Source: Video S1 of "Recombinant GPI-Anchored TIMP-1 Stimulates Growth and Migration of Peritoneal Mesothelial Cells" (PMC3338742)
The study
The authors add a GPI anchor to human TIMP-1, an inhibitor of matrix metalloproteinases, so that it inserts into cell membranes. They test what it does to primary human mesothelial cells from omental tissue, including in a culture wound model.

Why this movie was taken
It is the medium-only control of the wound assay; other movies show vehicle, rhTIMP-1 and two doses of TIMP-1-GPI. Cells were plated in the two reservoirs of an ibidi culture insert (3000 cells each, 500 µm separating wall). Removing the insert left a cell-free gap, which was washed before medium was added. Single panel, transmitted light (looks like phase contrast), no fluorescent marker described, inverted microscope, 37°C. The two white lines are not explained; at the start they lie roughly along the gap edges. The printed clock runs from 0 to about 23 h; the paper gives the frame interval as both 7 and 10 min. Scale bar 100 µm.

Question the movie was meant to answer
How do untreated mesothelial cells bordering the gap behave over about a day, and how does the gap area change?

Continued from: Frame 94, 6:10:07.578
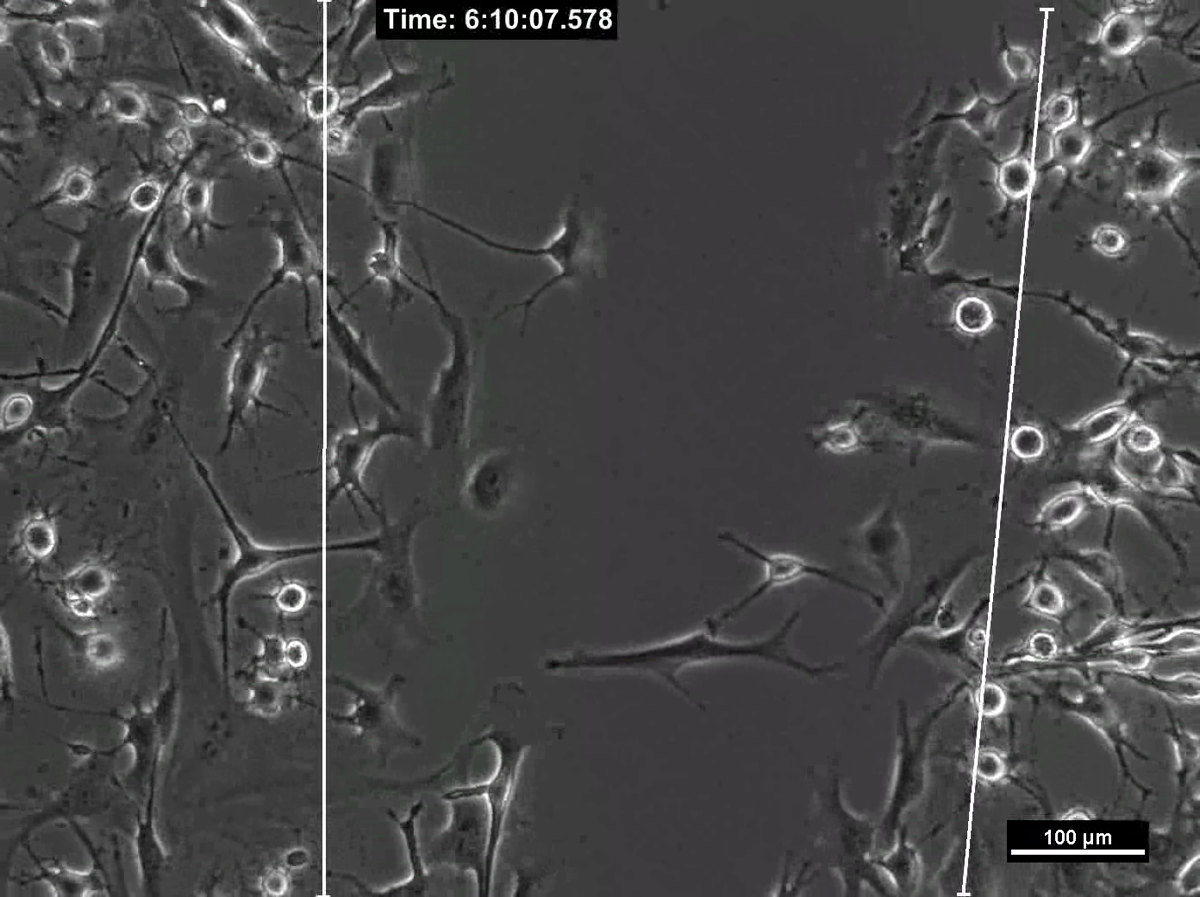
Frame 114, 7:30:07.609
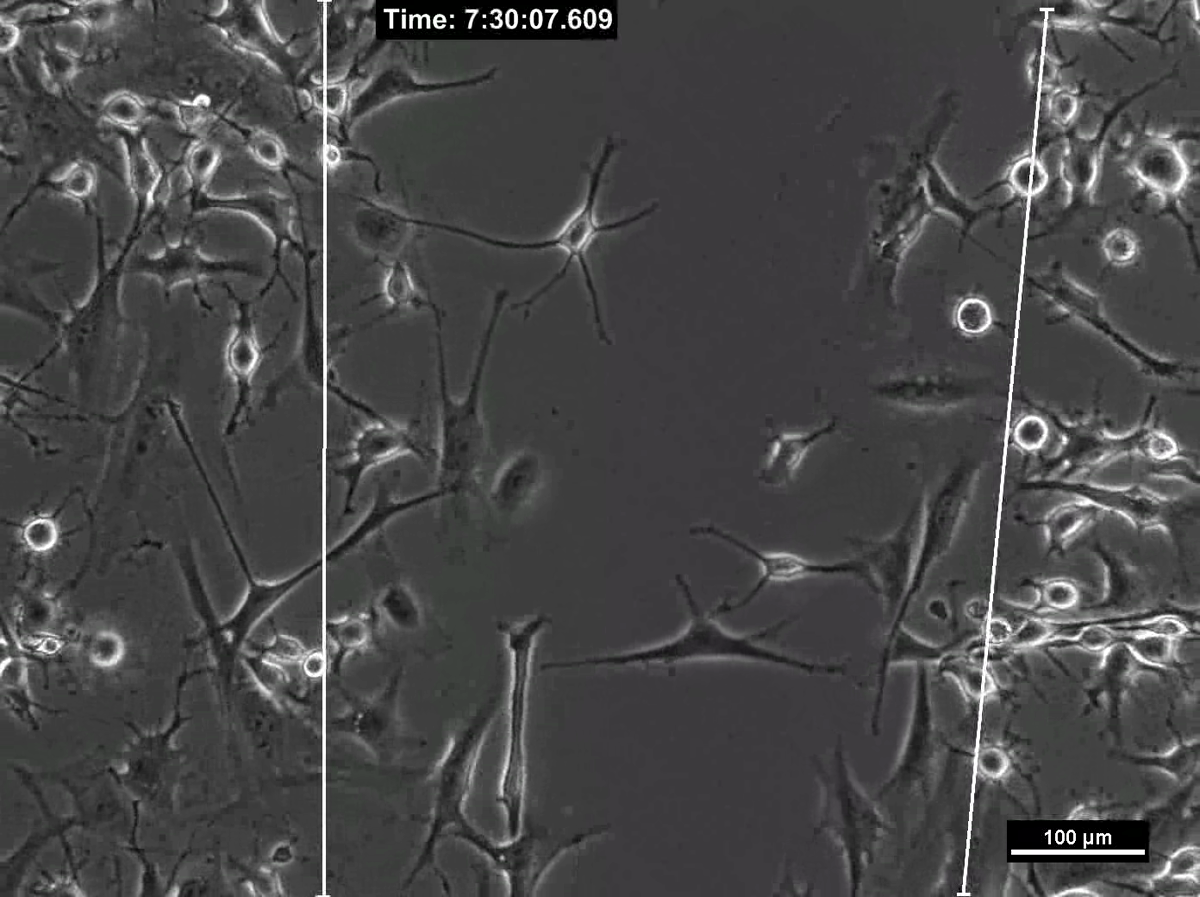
The opposing mesothelial fronts now meet, or nearly so, but advance stalls there and much of the gap stays bare. The leader's tip gains nothing in 80 minutes, while its body shortens and sprouts a side process. The opposing cell loses its broad inward lamella by 6:40 and stretches along the gap instead, extending about 50 µm in that direction and passing within roughly 10–20 µm of the leader's tip. Contact inhibition of locomotion could explain this, but the leader was already slowing and contact cannot be resolved, so tension between its adhesions could too.

The long-tethered cell swaps its fan for slender processes, one reaching about 40 µm further, while its body moves only about 15 µm. The strand behind the broad recruit parts around 6:40 and recoils into the sheet, yet the recruit does not surge, so its tether was not the main brake.

The first probable death occurs at the leader's home border: a small, bright round body loses its rim by 6:20 and becomes a pale sphere nearly 20 µm wide, which shrinks to granules by about 7:00, probably after membrane failure. Rounding does not lead only there: the formerly round cell leaves its flattened neighbour and crawls about 40 µm inward, so it was viable and motile. The two persistently round cells remain unchanged.

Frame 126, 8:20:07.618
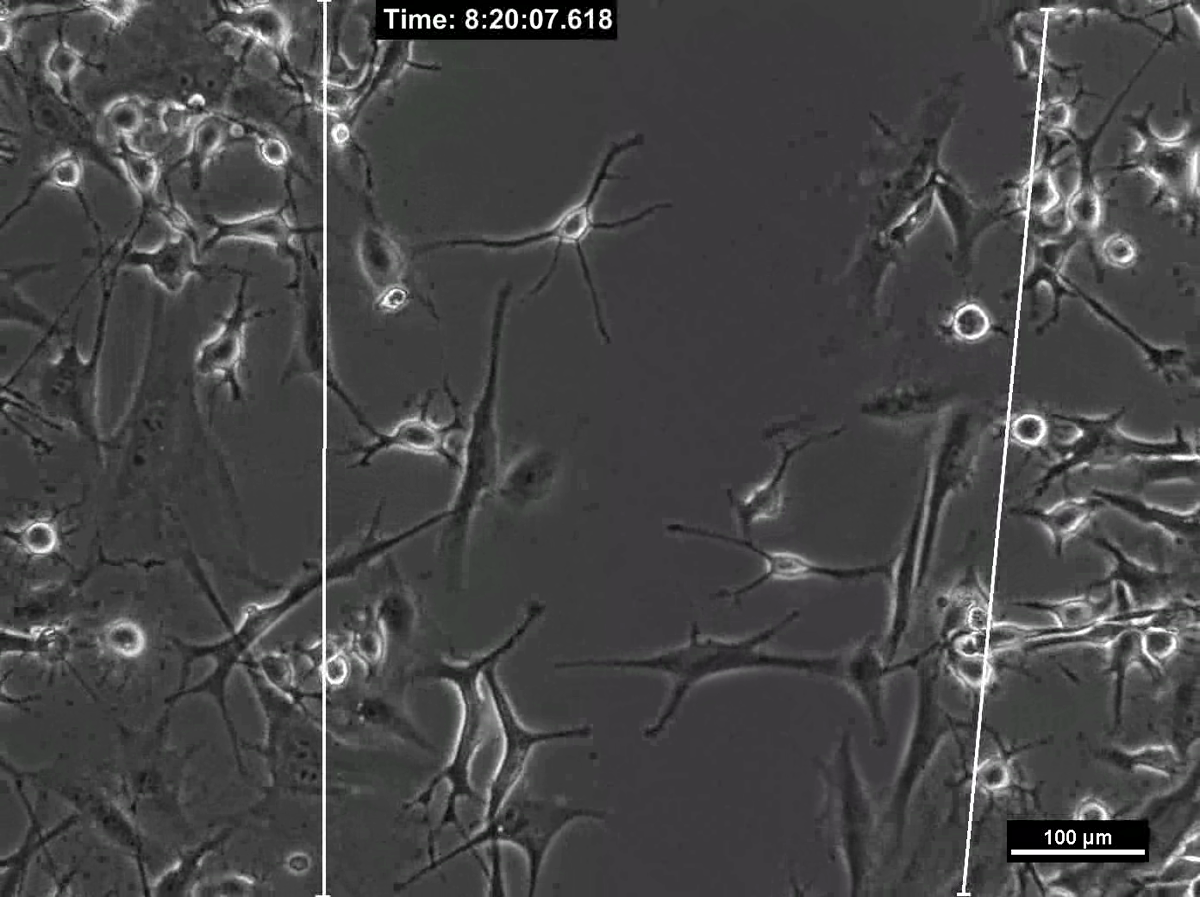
The mesothelial cells are mostly re-sorting their adhesions and axes rather than closing the gap. The cell opposing the leader holds its long, thin shape until 7:40. By 7:50 it has pulled its tip back roughly 30 µm, and it then sends a side arm about 30 µm farther into the gap. Adhesion failure under myosin tension probably explains the fast recoil. The leader's tip also slips back about 10 µm and a new side process grows, which fits mutual repulsion, though contact is still unproven. By 8:10 a neighbour of the recoiled cell extends an arm near its former tip site, so that substrate remains permissive.

Elsewhere, the long-tethered cell, now star-shaped, draws in its rear strand by about 40 µm while its body stays put, and a forked cell becomes a spindle along the gap. A tailed follower of the leader gains only about 20 µm at its tip. The formerly round cell crawls 30–35 µm, mostly along the gap. Near one border another small cell rounds up by 8:00, while the two persistently round cells remain unchanged.

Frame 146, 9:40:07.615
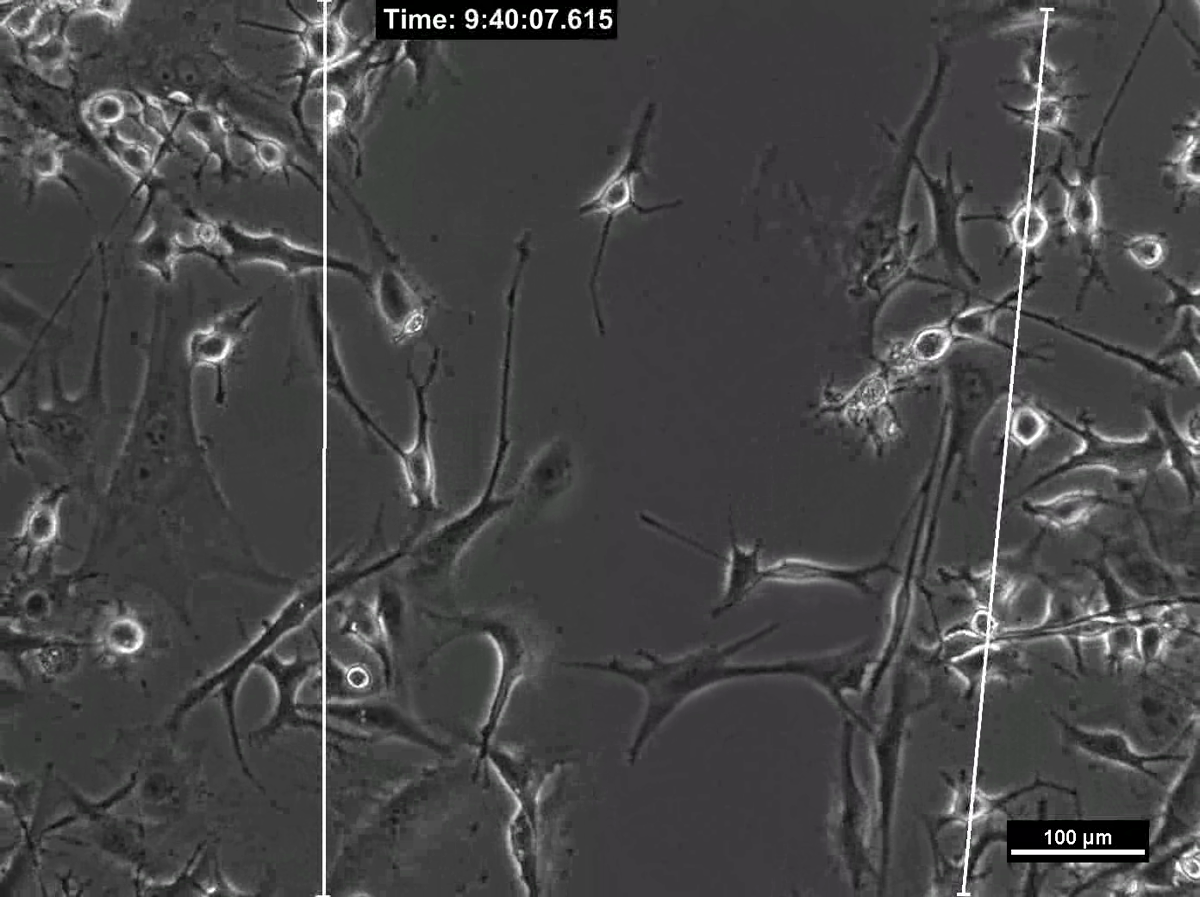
The mesothelial cells are still rearranging rather than closing the gap, and retraction at one end is now sometimes followed by body movement. The star-shaped cell draws in the rest of its long rear strand by 9:40, and its body moves about 35–40 µm. On the leader's side, the small formerly round cell draws in an arm after 8:40 and is pulled up against its tailed neighbour, probably by actomyosin contraction.

The leader's tip stays put while its body shifts roughly 25 µm and a side process lengthens. The two opposing cells withdraw their arms by 9:00; one then spreads a thin fan close to that tip, so any repulsion is not lasting.

By 9:00 a thin, flat cell in the gap has vanished, and a blebbing body appears about 55 µm away. It may be that cell after contracting, or a newly settled one. From 9:20 its blebs sit on branched, beaded arms. These could be re-spreading processes, but dying monocytes shed fragments from similar beaded protrusions (PMC4490561), so its fate is open. Beside it, one of the two persistently round border cells has put out short processes since about 8:40, and a border cell crawls about 50 µm to meet it; the other turns angular. Hours of rounding had not disabled either.

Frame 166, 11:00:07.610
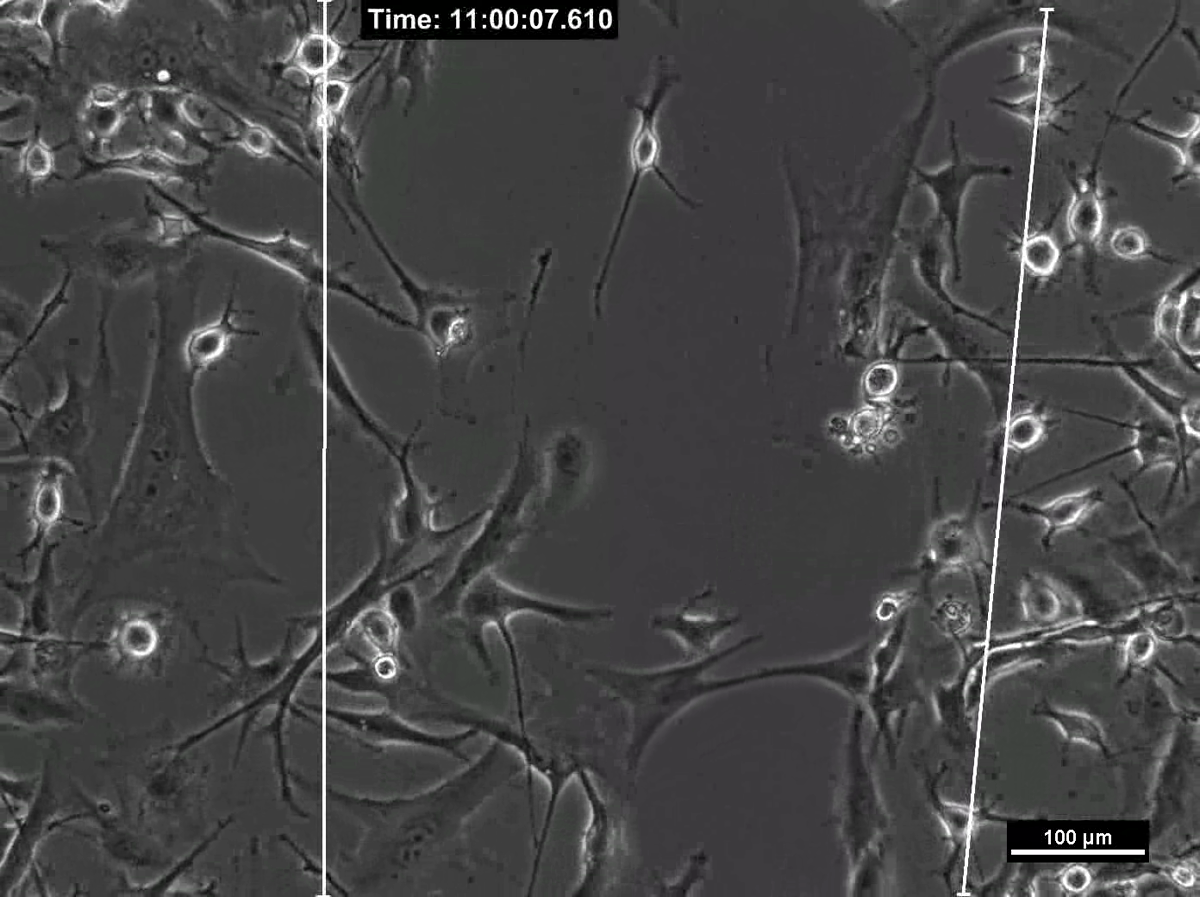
The mesothelial cells are losing long, tensioned links faster than they extend new ones, so little of the gap closes. On the leader's side, an elongated cell parts from a small angular partner between 10:00 and 10:20, then its inward end recoils about 100 µm in 20 minutes and the cell is left as a small bright body by 10:40. The partner ends up against the leader. Contraction after adhesion loss probably explains that speed, far above crawling. A long strand along the same border thins and disappears by 11:00. On the opposite side, an upright process shrinks to a faint thread with a detached-looking tip.

Advance continues locally: a tailed cell moves 35–40 µm inward, and the cell facing the leader sends an arm past its tip by 10:30 and keeps it there, weakening contact inhibition as the main brake. The leader's tip slips back about 20 µm.

Death continues at the leader's home border: a bright round cell there loses its rim by 10:10 and swells to a pale, granular sphere over 30 µm wide by 10:40, then starts to shrink, probably after membrane failure. The blebbing cell in the gap loses most of its arms, which makes death likelier, and its neighbour also rounds up.

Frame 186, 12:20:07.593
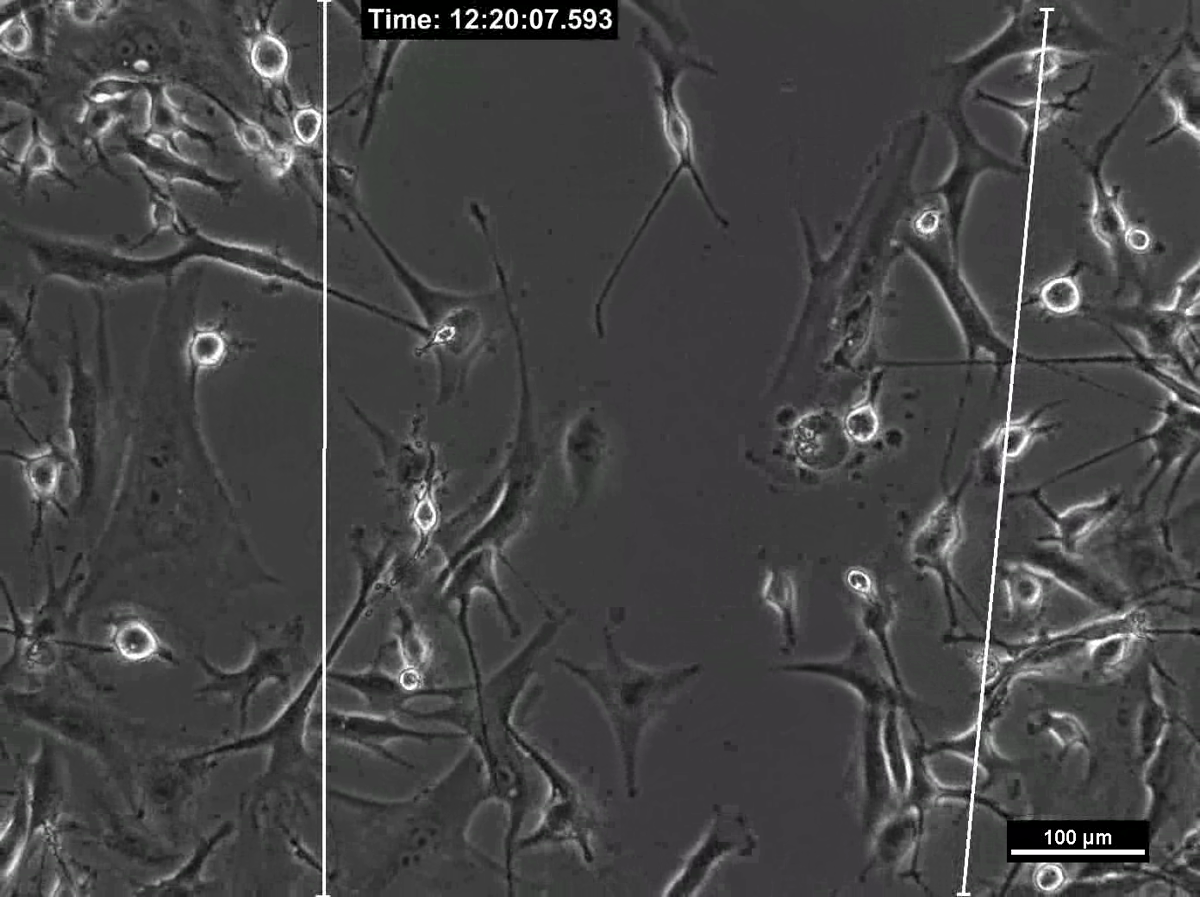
One mesothelial cell in the gap has died, and the leader is cut loose as its long bridge to the border fails. The blebbing cell still has a bright rim at 11:10 but is a pale, swollen sphere about 40 µm wide among dark remnants by 11:20. It then stays that way, which suggests membrane rupture after apoptosis-like blebbing, though no death marker confirms the pathway. Its round neighbour stays bright and tethered, so this is not local killing.

The leader's stretched rear bridge to a border cell parts between 11:20 and 11:30. Both ends shorten, and the leader settles as a free, pointed cell in mid-gap. Its front shifts only about 20 µm by 12:20, so the rear tether was not its main brake.

Beside the leader, the small angular cell stretches out until its tip lies about 10 µm from the opposing cell's arm at 11:20–11:40. The arm then withdraws about 30 µm, and the small cell moves about 60 µm back towards its own border. Contact repulsion fits, but so does adhesion failure under tension.

The upright process that had thinned to a thread thickens again, so it had stayed continuous.

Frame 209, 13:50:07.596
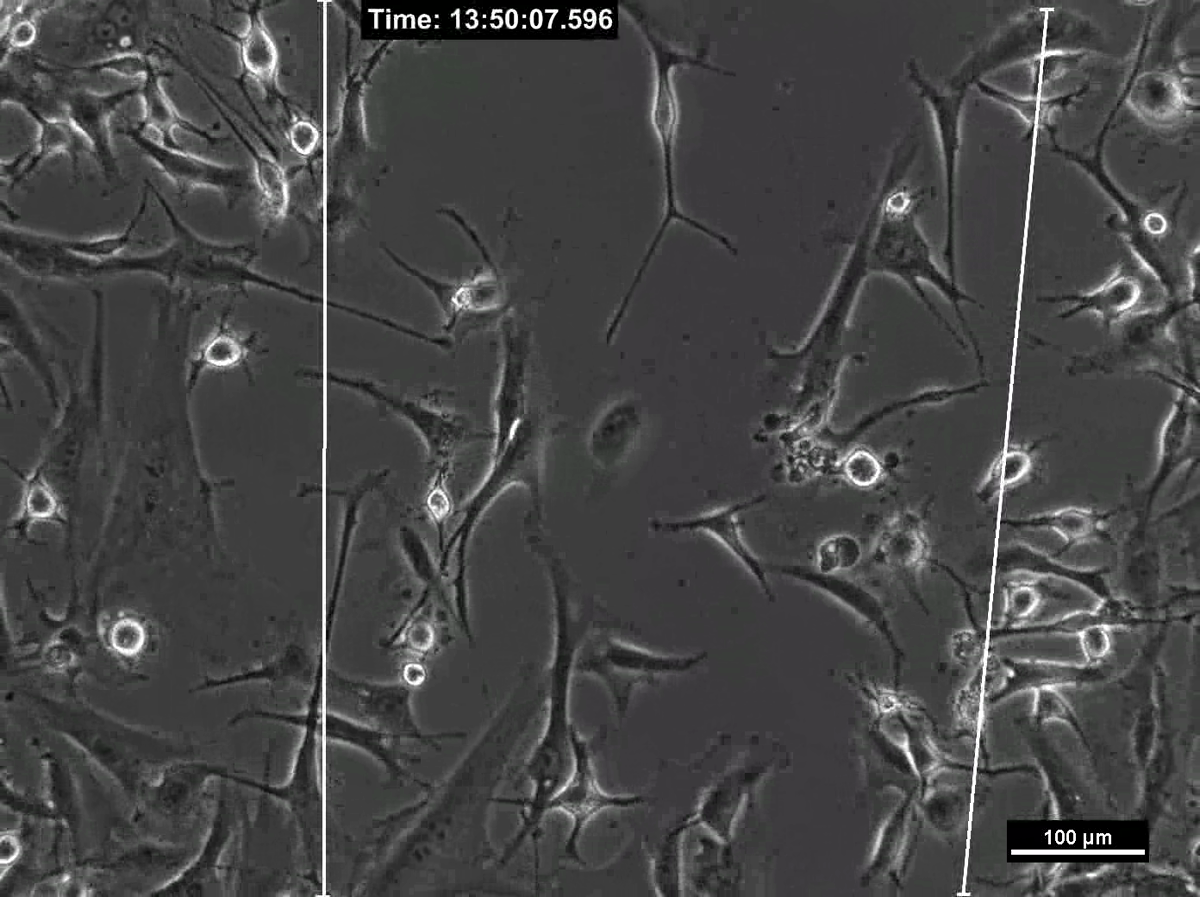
Cell death is spreading among the small rounded mesothelial cells, while retractions keep cancelling local advance. The ruptured sphere in the gap collapses into granules by 12:50. A small round cell nearer the leader, probably the one that recoiled into a bright body at 10:40 and now lying against a tailed cell, stays bright until 13:20, dulls by 13:30 and becomes a pale, swollen sphere by 13:50, probably as its membrane fails. Loss of adhesion thus came about three hours before its death, which fits anoikis without proving it. The tailed cell stretches into a spindle, so the damage is not shared on contact. Nearby, a border cell's inward arm, still extended at 13:00, is gone by 13:10–13:20, pulled about 100 µm back into a spiky, irregular body; adhesion loss under tension could explain this, or early death.

The small angular cell that had retreated towards its border returns, its tip advancing roughly 80 µm into mid-gap as it becomes three-pointed, so any repulsion was temporary. The leader drops arms after 13:20 without gaining ground. A long strand to the sheet parts around 13:00, and a round cell behind the border grows processes, so rounding still does not always mean death.

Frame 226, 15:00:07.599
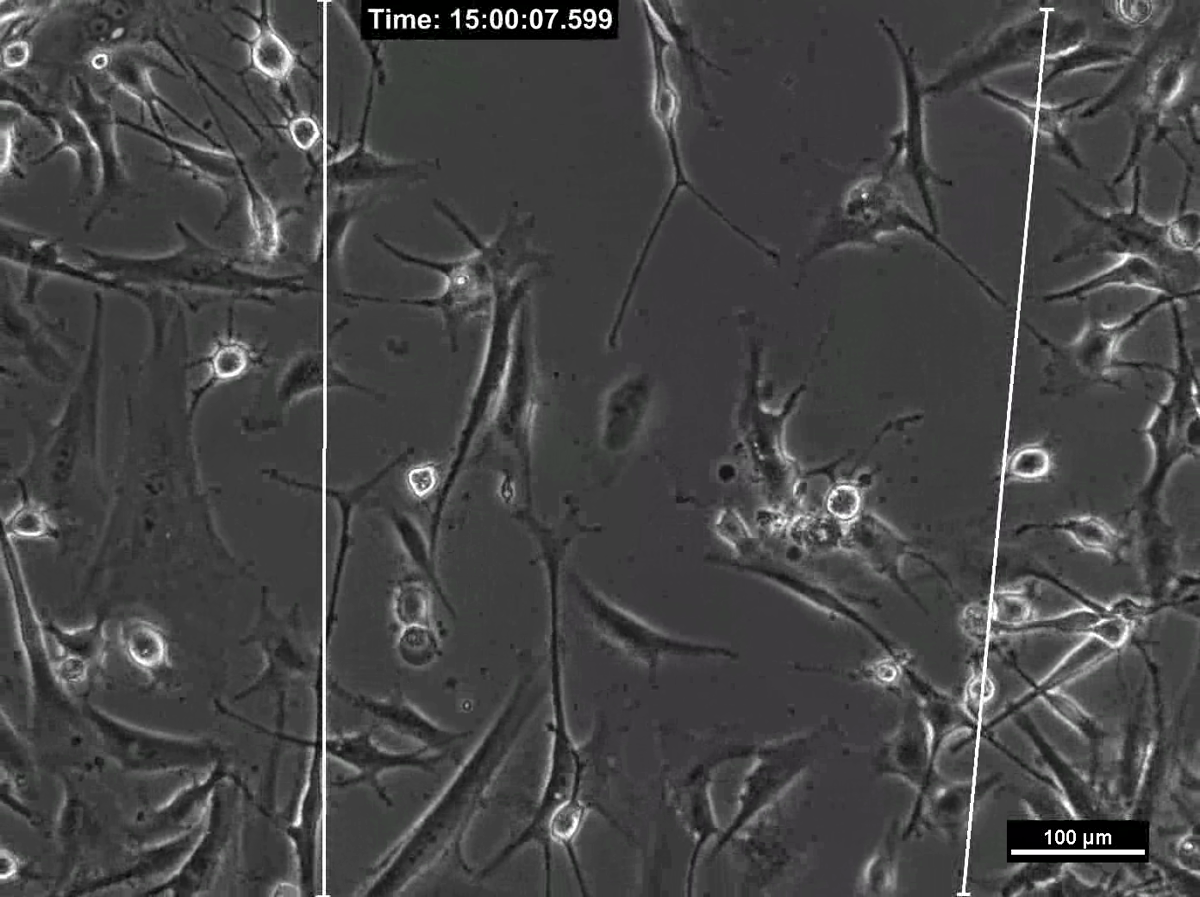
Cell death and loss of adhesion continue, and they offset the few mesothelial cells that extend. A small, bright round body just inside the leader's opposite border dulls and swells by 14:00–14:20, probably another membrane failure. A bright body lying on a flat cell near the other border does the same by 14:10 and stays there as a granular sphere, while the cell beneath keeps its spread shape. The ruptured sphere near the tailed cell shrinks by 14:20. By 14:40 its remains have merged with the earlier granules, which shifted about 50 µm, probably dragged by adherent cells; uptake is not visible.

The spiky border cell that had lost its arm now flattens and regrows processes among the debris, favouring adhesion loss over early death. The tailed cell extends about 50 µm into mid-gap, so nearby death does not stop protrusion. The three-pointed cell beside it loses its arms by 14:30 and withdraws about 45 µm.

Elsewhere, a border cell frees its inward end by 14:10 and retreats about 70 µm towards its sheet. A long cell thins and then parts from its partner after 14:40, consistent with failure under tension. Much of the gap remains bare.

